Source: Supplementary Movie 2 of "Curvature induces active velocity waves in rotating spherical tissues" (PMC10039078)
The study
The authors grow spheroids of human mammary epithelial cells (MCF10A) from single cells for about 5 days in a 3D matrix containing Matrigel (the text gives both alginate and collagen as the other component). They follow how cells move together in these curved tissues and compare this with an active particle model.

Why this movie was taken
It is an overview of cell movement in all the experimental spheroids. Nuclei carried GFP-NLS, were imaged in 3D by confocal microscopy and were tracked with TrackMate. This is a plot of tracking data, not raw fluorescence: black dots should be the tracked nuclei, and gray lines are their trajectories. Fifteen spheroids are laid out in three rows of five, ordered by radius; none is labelled as a different treatment. Radii in the study are about 15-40 µm; there is no scale bar. The observation interval is 10 min, and the printed clock runs from 0.0 to 23.17 h. The viewing direction, and whether drift of each spheroid was removed, are not stated.

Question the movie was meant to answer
How do the cells within each spheroid move over time, is their movement coordinated, and does it differ between spheroids?

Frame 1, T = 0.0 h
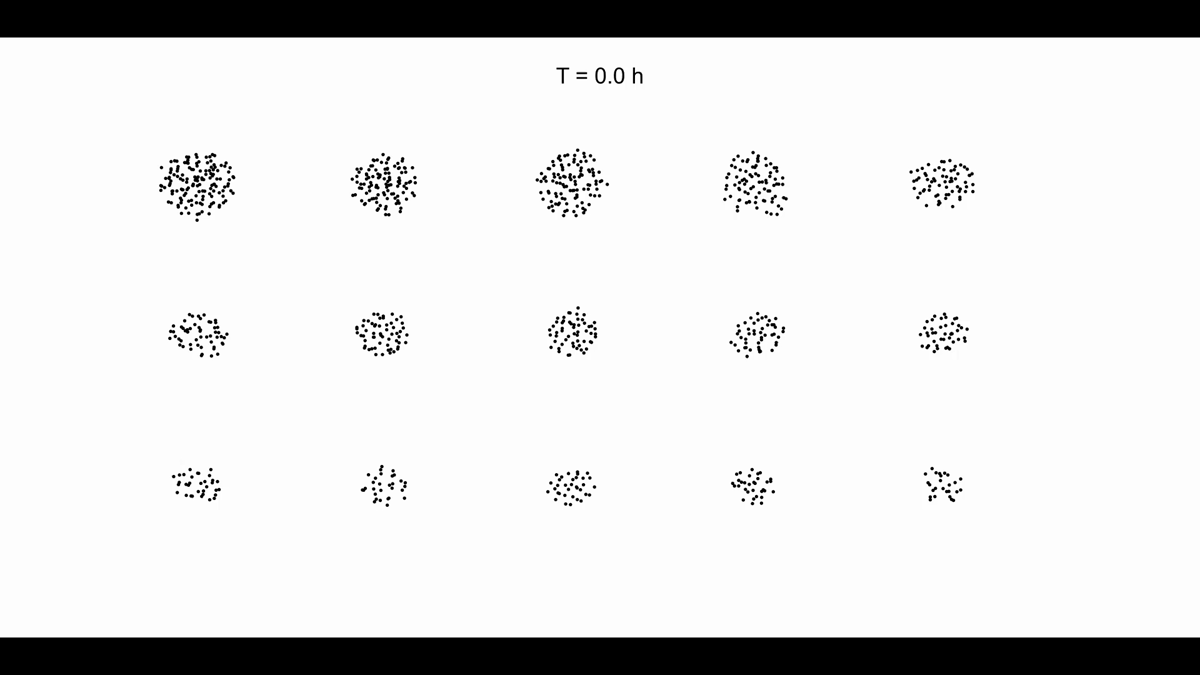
Each cluster is a mammary epithelial spheroid, a small tissue that grew by division from a single MCF10A cell, and each dot should be one cell's tracked nucleus. From other work, E-cadherin junctions hold such cells together and transmit force between neighbours, while integrins grip the laminin-rich matrix around the outer layer. Cells crawl using actin protrusions and myosin contraction. Because the tissue is closed, with no free edge to advance into, cells that align their front-rear polarity can keep moving only by circulating, and MCF10A acini are known to rotate as a unit in Matrigel. The experiment asks whether these cells align in this way, how long any shared direction lasts, and whether spheroid size matters.

At the start, the spheroids are compact and roughly rounded, though several are flattened or irregular. The largest holds well over a hundred nuclei and the smallest only a few dozen, so they probably differ in how many divisions they have completed. Nuclei fill the whole outline, but this flattened view of a 3D tissue overlays front, back and interior, so it cannot show whether a lumen exists. No trajectories have accumulated yet, so the frame says nothing about motion; the cells may already be moving.

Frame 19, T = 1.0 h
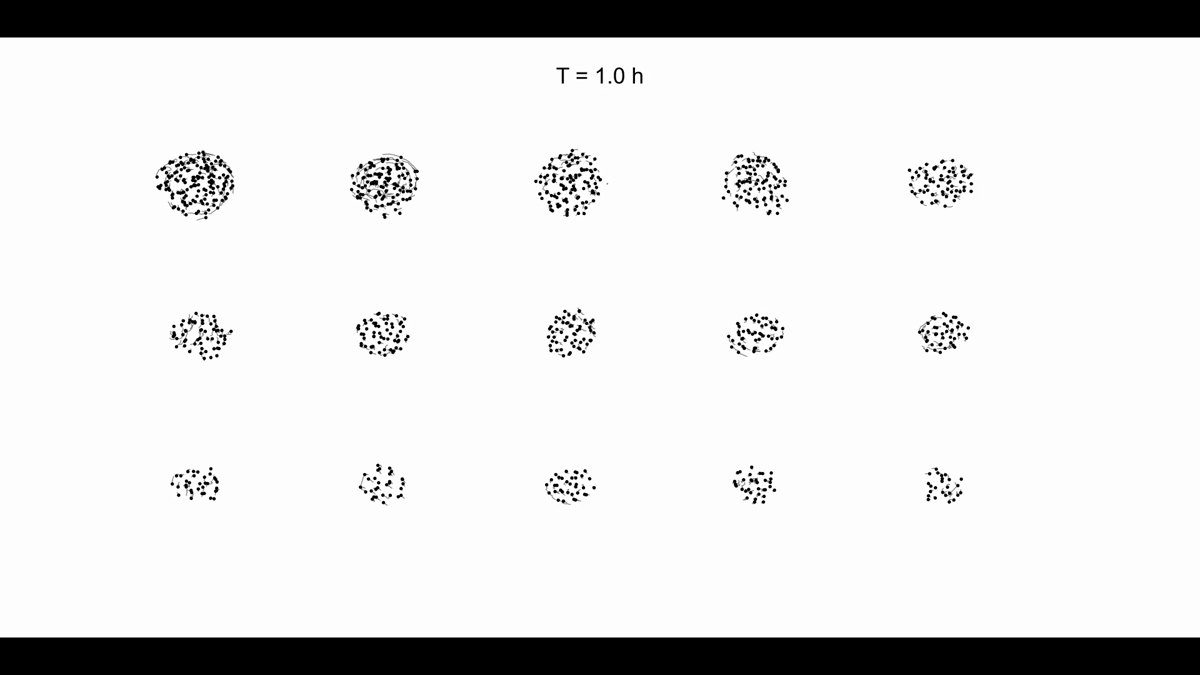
Cells in the two largest spheroids are already circulating, but in opposite senses: counter-clockwise in the largest, at roughly 10° per hour, and clockwise in the second-largest, somewhat faster. Their nuclei leave nested, curved trajectories that follow the tissue's outline. Drift would give parallel tracks, and a turning sample or stage would carry all the tissues the same way, so these arcs report rotation by the cells of each tissue, about an axis tilted roughly toward the viewer. Such early motion suggests that polarity was aligned before recording began. Probably, outer cells pull on the matrix through integrins while junctions keep neighbours moving the same way, but neither is labelled here.

Size does not set who rotates. In the last two spheroids of the middle row, short tracks already share a sense, clockwise in the fourth and counter-clockwise in the last, at about 9° and 15° per hour; the arcs look short because these tissues are small. The first of that row shows longer, slanted interior paths, and most others only short ones. Outlines barely change, so cells move within closed tissues without visible expansion or invasion.

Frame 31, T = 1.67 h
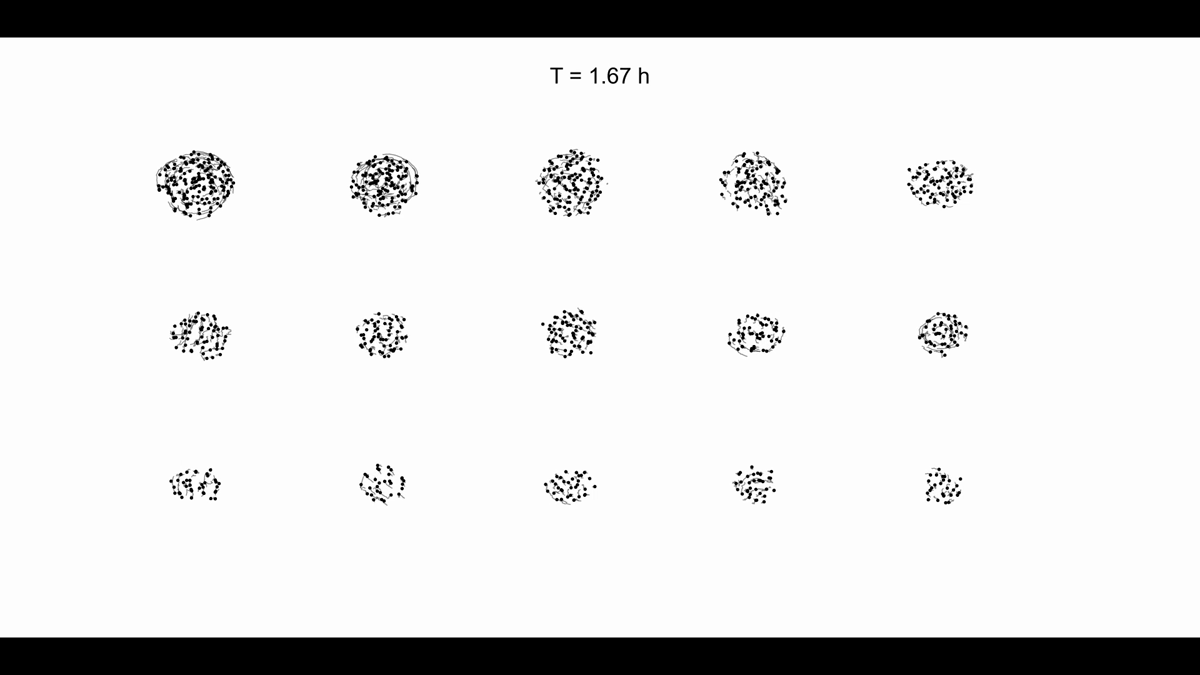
The cells of the two largest spheroids keep circulating, each in its own sense, so the shared direction has lasted well over an hour. The second-largest is slowing: its clockwise turn falls to about half its first-hour rate. In the last spheroid of the middle row, the tracks are now long enough to bend visibly around the margin. Its cells have turned at a steady 15-16° per hour since the start, faster in angle than the largest tissue, which weakens the idea that rotation needs many cells. The fourth of that row also keeps its clockwise circulation.

In the third-largest spheroid, tracks have lengthened, but they are short and form no clear common loop. Its cells move more slowly, with only a weak counter-clockwise bias, so their alignment is partial or their axis lies nearer the image plane. Most of the smallest spheroids still show only short paths.

The number of nuclei hardly changes in the third-largest and rises by only about a tenth in the second-largest. The denser look comes mainly from lengthening trails, not from proliferation.

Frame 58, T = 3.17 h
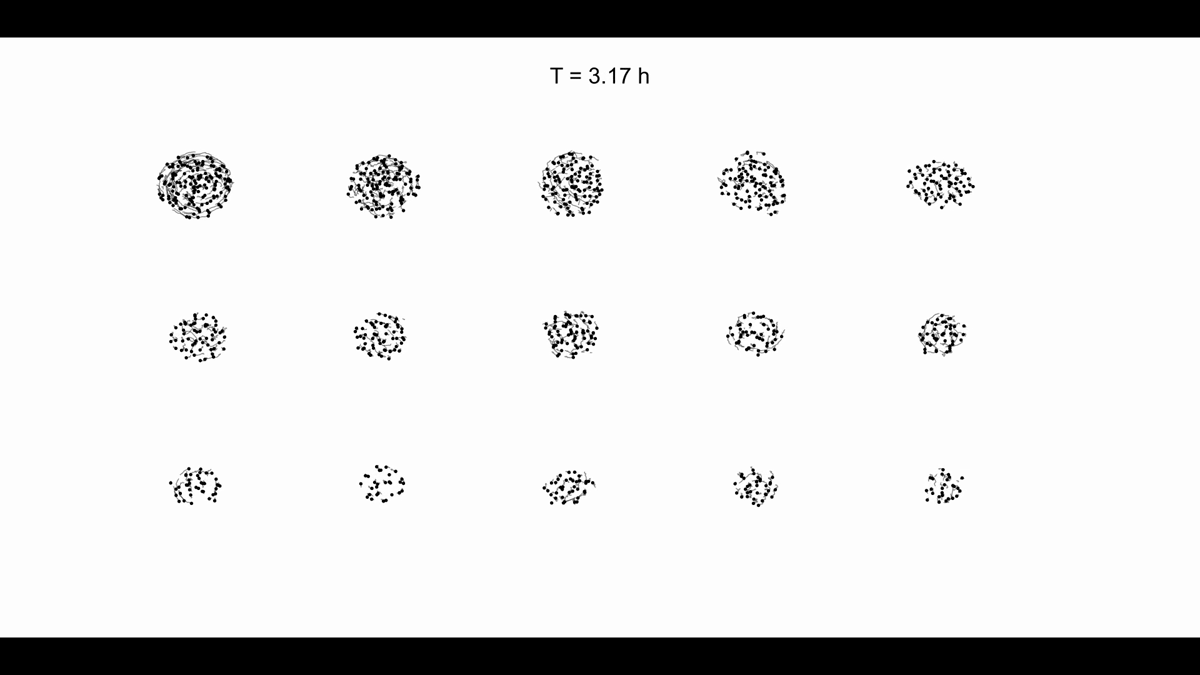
The cells of the largest spheroid keep circulating, and faster: their counter-clockwise turn has risen to about 15° per hour. The second-largest behaves differently. Its marginal arcs break up from about 2.2 h, its cells slow by roughly a quarter, and just before 3 h their net circulation passes through zero. Long parallel paths do not appear at this moment, as they would if a still-coordinated tissue merely tilted its axis into the image plane. Loss of alignment together with slowing is therefore likelier than tilt alone. Earlier arcs disappear because each trail shows only about the last 1.7 h of movement.

The last spheroid of the middle row also weakens, its circulation falling by about half near 3 h. The fourth of that row keeps a ring of marginal arcs, clockwise as before. The third-largest becomes rounder and gains somewhat more curved paths, with a modest counter-clockwise bias, perhaps as its cells align. Coordination therefore changes within hours, on separate schedules and without a simple dependence on size.

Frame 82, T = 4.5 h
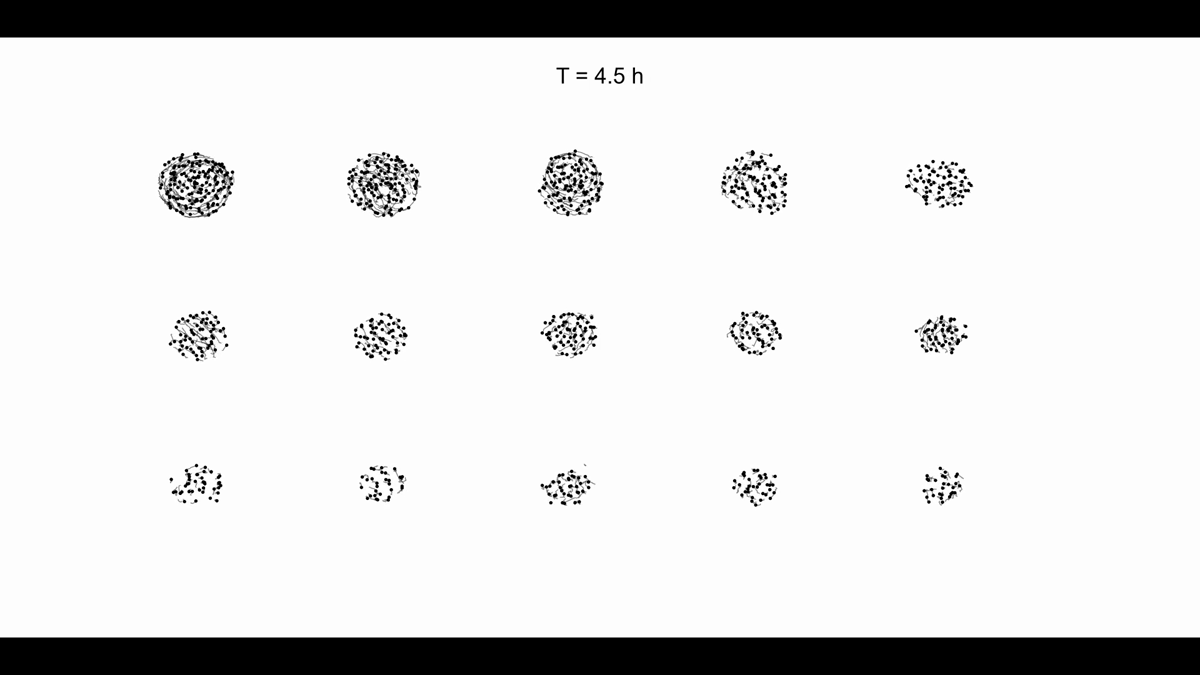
The second-largest spheroid's cells regain a shared circulation, but in the opposite sense: they now turn counter-clockwise, at about 12° per hour, where they first turned clockwise. Their tracks lengthen from about 3.8 h and form curved paths around a common centre. Because motion slowed and lost order in between, the cells' polarities probably disorganised and then realigned the other way, although an axis swinging through the image plane could also contribute. The largest spheroid never pauses. The third-largest now shows arcs along its margin, also counter-clockwise, supporting the suspicion that its cells were aligning.

The first spheroid of the middle row moves differently. From about 3.5 h, its nuclei leave roughly parallel, slanted paths while the outline stays in place. Similar shares of them move each way along this line, so one face of the tissue probably moves opposite to the other, as rotation about an axis near the image plane requires. Most of the smallest spheroids still leave short paths, so slow, unaligned or hidden motion remains possible there.

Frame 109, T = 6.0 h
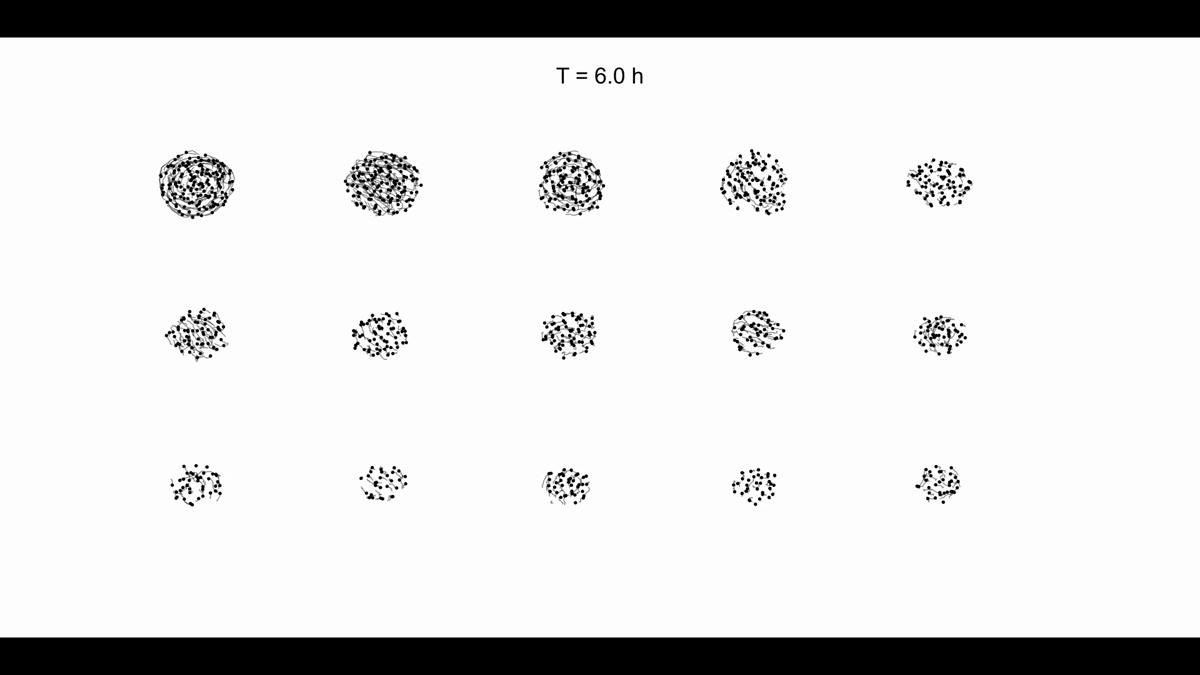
The cells of the largest spheroid have now held a shared circulation for six hours and are still speeding up: they turn at about 18-20° per hour, nearly twice the starting rate, and trace almost complete rings around a steady centre. This persistence suggests that polarity alignment is being continually reinforced between neighbours, since a single cell's polarity would be expected to wander over such a time.

In the second-largest spheroid, cells keep moving but the pattern changes: from about 5 h, long paths increasingly cross the interior and overlap, rather than nesting around one centre. Because the tracks stay long, slowing is unlikely. The rotation axis has probably tilted toward the image plane, overlaying front and back cells, although partial loss of alignment would also produce crossing paths.

The fourth spheroid of the middle row appears to make the same turn. Its cells have circulated clockwise since the start, and from about 5 h their ring gives way to slanted paths across the interior, as when an axis tilts into the image plane. The first in that row keeps its slanted paths. Most of the smallest spheroids show little ordered motion, and outlines remain largely stable.

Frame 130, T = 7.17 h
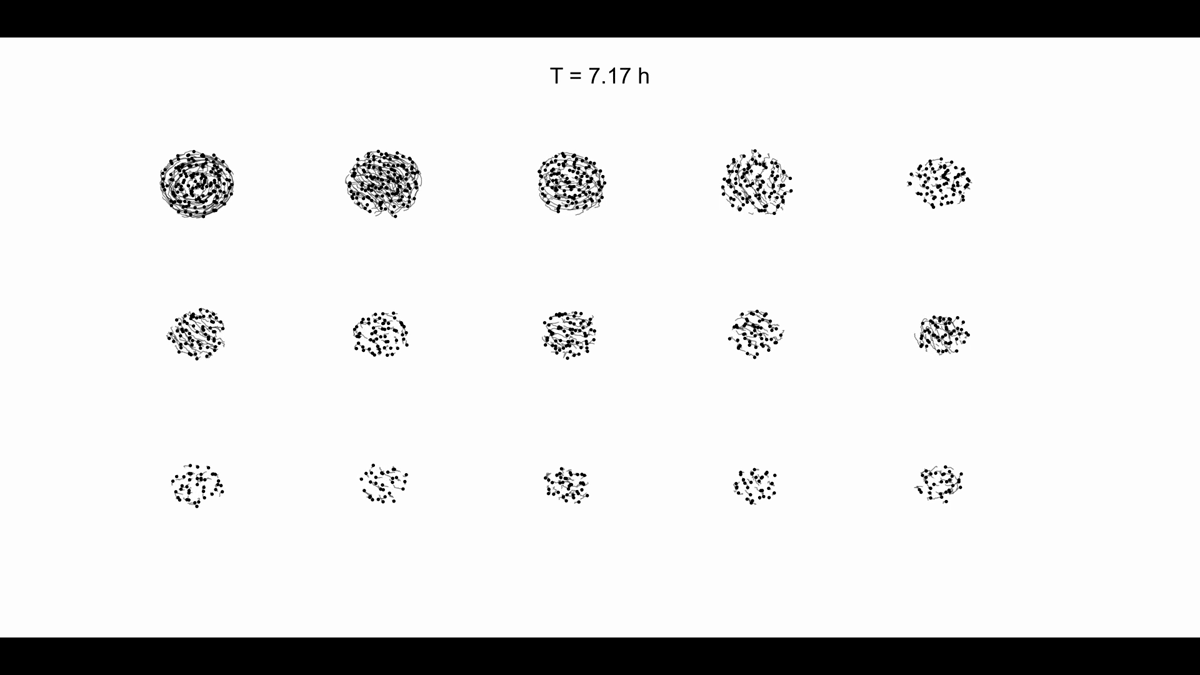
The cells of the second-largest spheroid are still moving together. The crossing paths of 6 h give way, clearly by about 7 h, to long, roughly parallel paths slanting across the interior, while the outline stays in place. A counter-clockwise turn remains beneath them, so the axis is probably oblique, not fully in the image plane. Ordered tracks favour tilt over lost alignment. The axis can therefore probably wander while neighbours remain coordinated, perhaps because a nearly round tissue has little shape to fix it. The largest spheroid's cells nevertheless keep their original axis past seven hours, now turning at about 24° per hour.

In the middle row, cells of the third and last spheroids leave longer tracks, the last mainly from about 7 h. The fourth keeps its slanted, nearly parallel paths, so its motion has outlasted the change from rings and its cells stay coordinated about a tilted axis. The fourth-largest spheroid also gains longer paths, without a clear common loop. Among the smallest tissues, the third and last of the bottom row begin to turn counter-clockwise after about 6.5 h.

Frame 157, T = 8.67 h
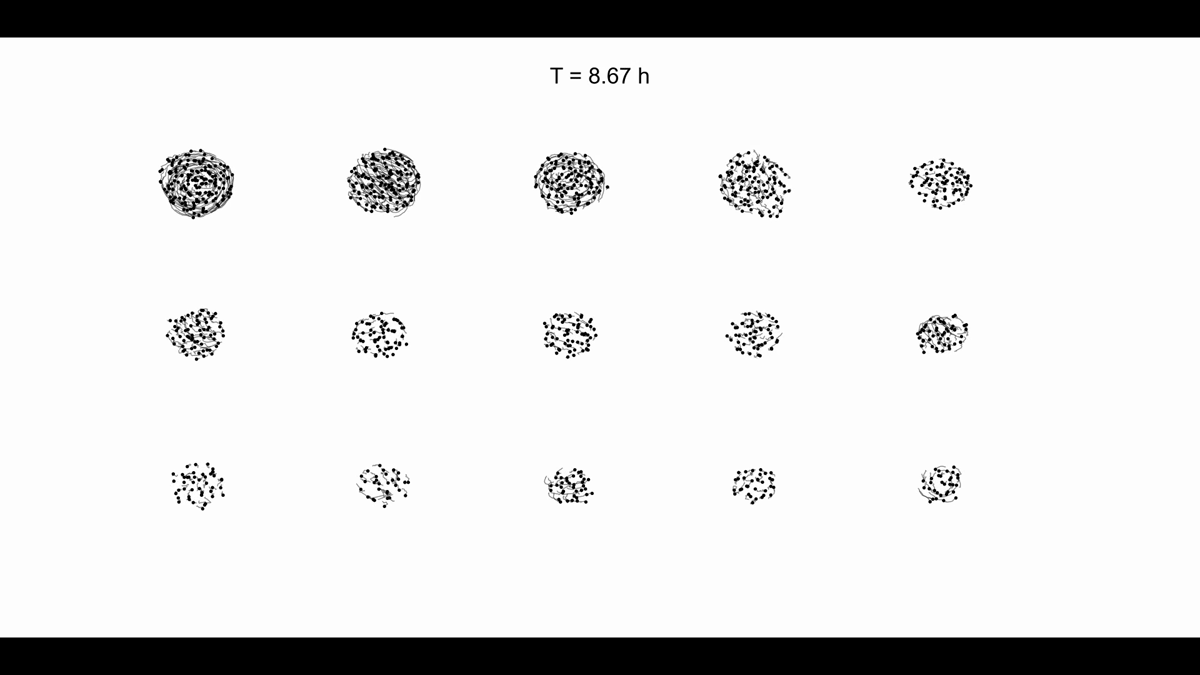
Coordinated motion is now unmistakable in the smallest spheroid, whose nuclei trace arcs right around its margin at roughly 20° per hour, about as fast in angle as the largest tissue. A few dozen cells are enough to share a direction, which weakens the idea that circulation needs a large tissue. The second and third spheroids of the bottom row also gain longer tracks. Those of the second run mostly straight across it, whereas the third's carry a counter-clockwise bias.

In the last spheroid of the middle row, cells circulate around the margin again after weakening near 3 h, and in the same counter-clockwise sense, so that loss was reversible. The third-largest strengthens its nested arcs to about 20° per hour, supporting progressive alignment, while the largest keeps its rings. The second-largest retains slanted interior paths alongside some marginal arcs, consistent with an obliquely tilted axis.

The first spheroid of the middle row keeps its slanted paths, whereas tracks shorten in the third, whose cells have probably slowed. Spheroids thus change state independently, which argues against a common cue timing the changes.

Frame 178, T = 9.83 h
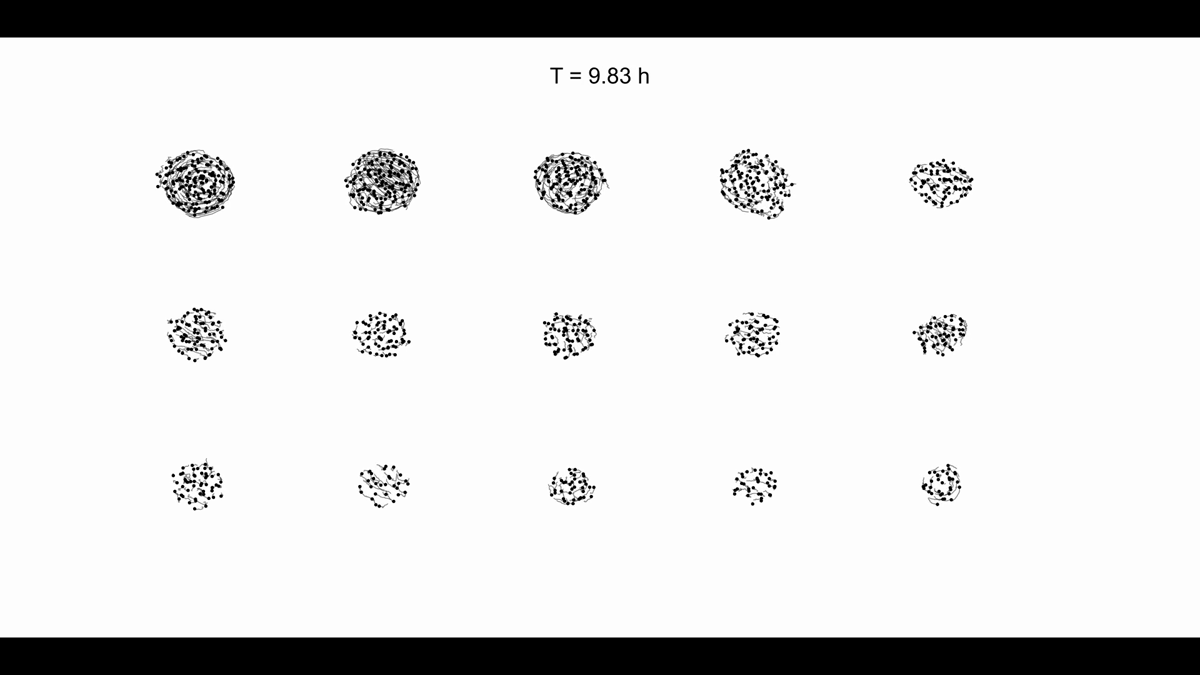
The three largest spheroids' cells keep circulating, all three counter-clockwise. The largest turns around nearly the same centre after almost ten hours, but more slowly, at about 15° per hour against a peak near 24°, and the third-largest has slowed too. In the second-largest, slanted interior paths persist while arcs along the margin become more continuous, so its rotation axis is probably turning partly back toward the viewer.

Small tissues also sustain directed motion. In the second spheroid of the bottom row, nuclei leave roughly parallel, slanted paths while the outline stays put, and similar numbers travel each way, as expected if its few dozen cells rotate about an axis near the image plane. The smallest spheroid keeps a full ring of marginal arcs, so its circulation has lasted about three hours. The first spheroid of the middle row keeps its slanted paths.

Elsewhere the pattern changes: the last spheroid of the middle row loses much of its marginal loops while interior paths persist, so its axis may be tilting. The fourth-largest starts to draw clockwise arcs along its margin.

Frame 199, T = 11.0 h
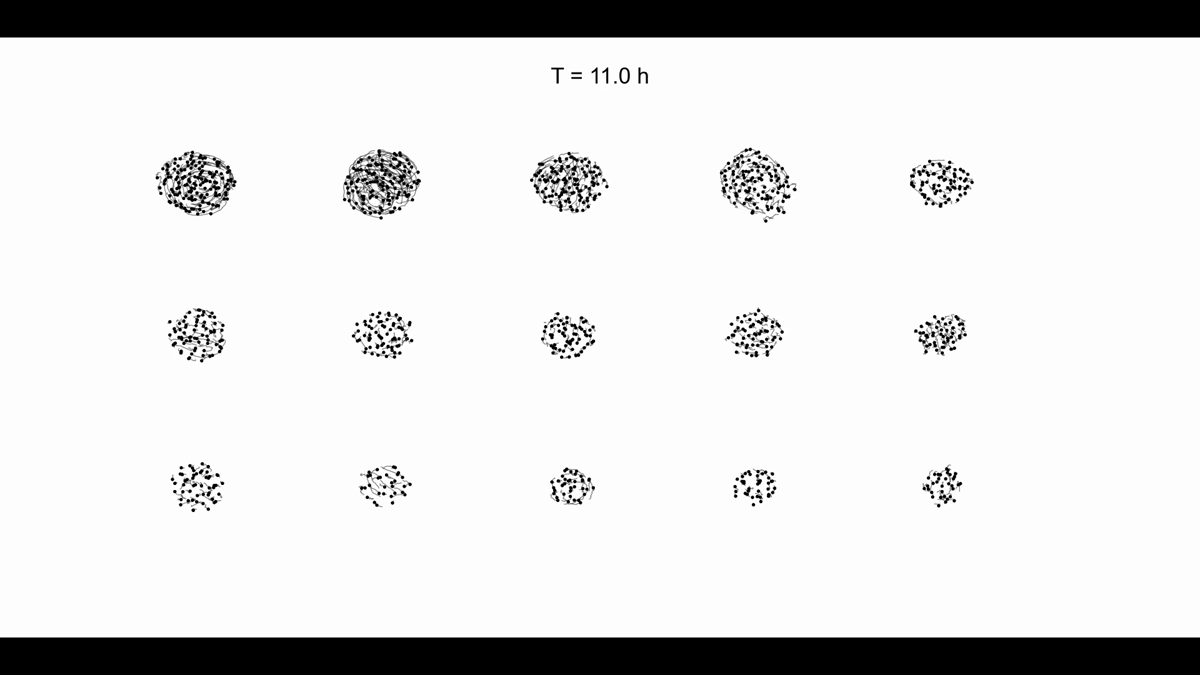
The cells of the second-largest spheroid keep moving together while their axis of rotation apparently continues to reorient. By 11 h their long, slanted paths bend around a centre near the spheroid's lower edge and join arcs along the margin. An off-centre hub is what an oblique axis would produce where it meets the tissue surface, which supports axis wandering over repeated loss and recovery of alignment.

The largest spheroid's cells still circulate, but their turn has fallen to about 10° per hour, and cells along one flank slow first. In the third-largest, cells slow sharply from about 9 h to nearly half their speed by 10.5 h, and its arcs break up. The alignment I described as progressive was therefore not lasting.

The fourth-largest now draws arcs around its whole margin, clockwise at roughly 9° per hour, its first clear common loop. The second spheroid of the bottom row keeps its directed paths and the third rings its margin counter-clockwise at almost 20° per hour, whereas the smallest loses its circulation after about 10 h. Even similarly small tissues thus differ in how long visible coordination lasts.

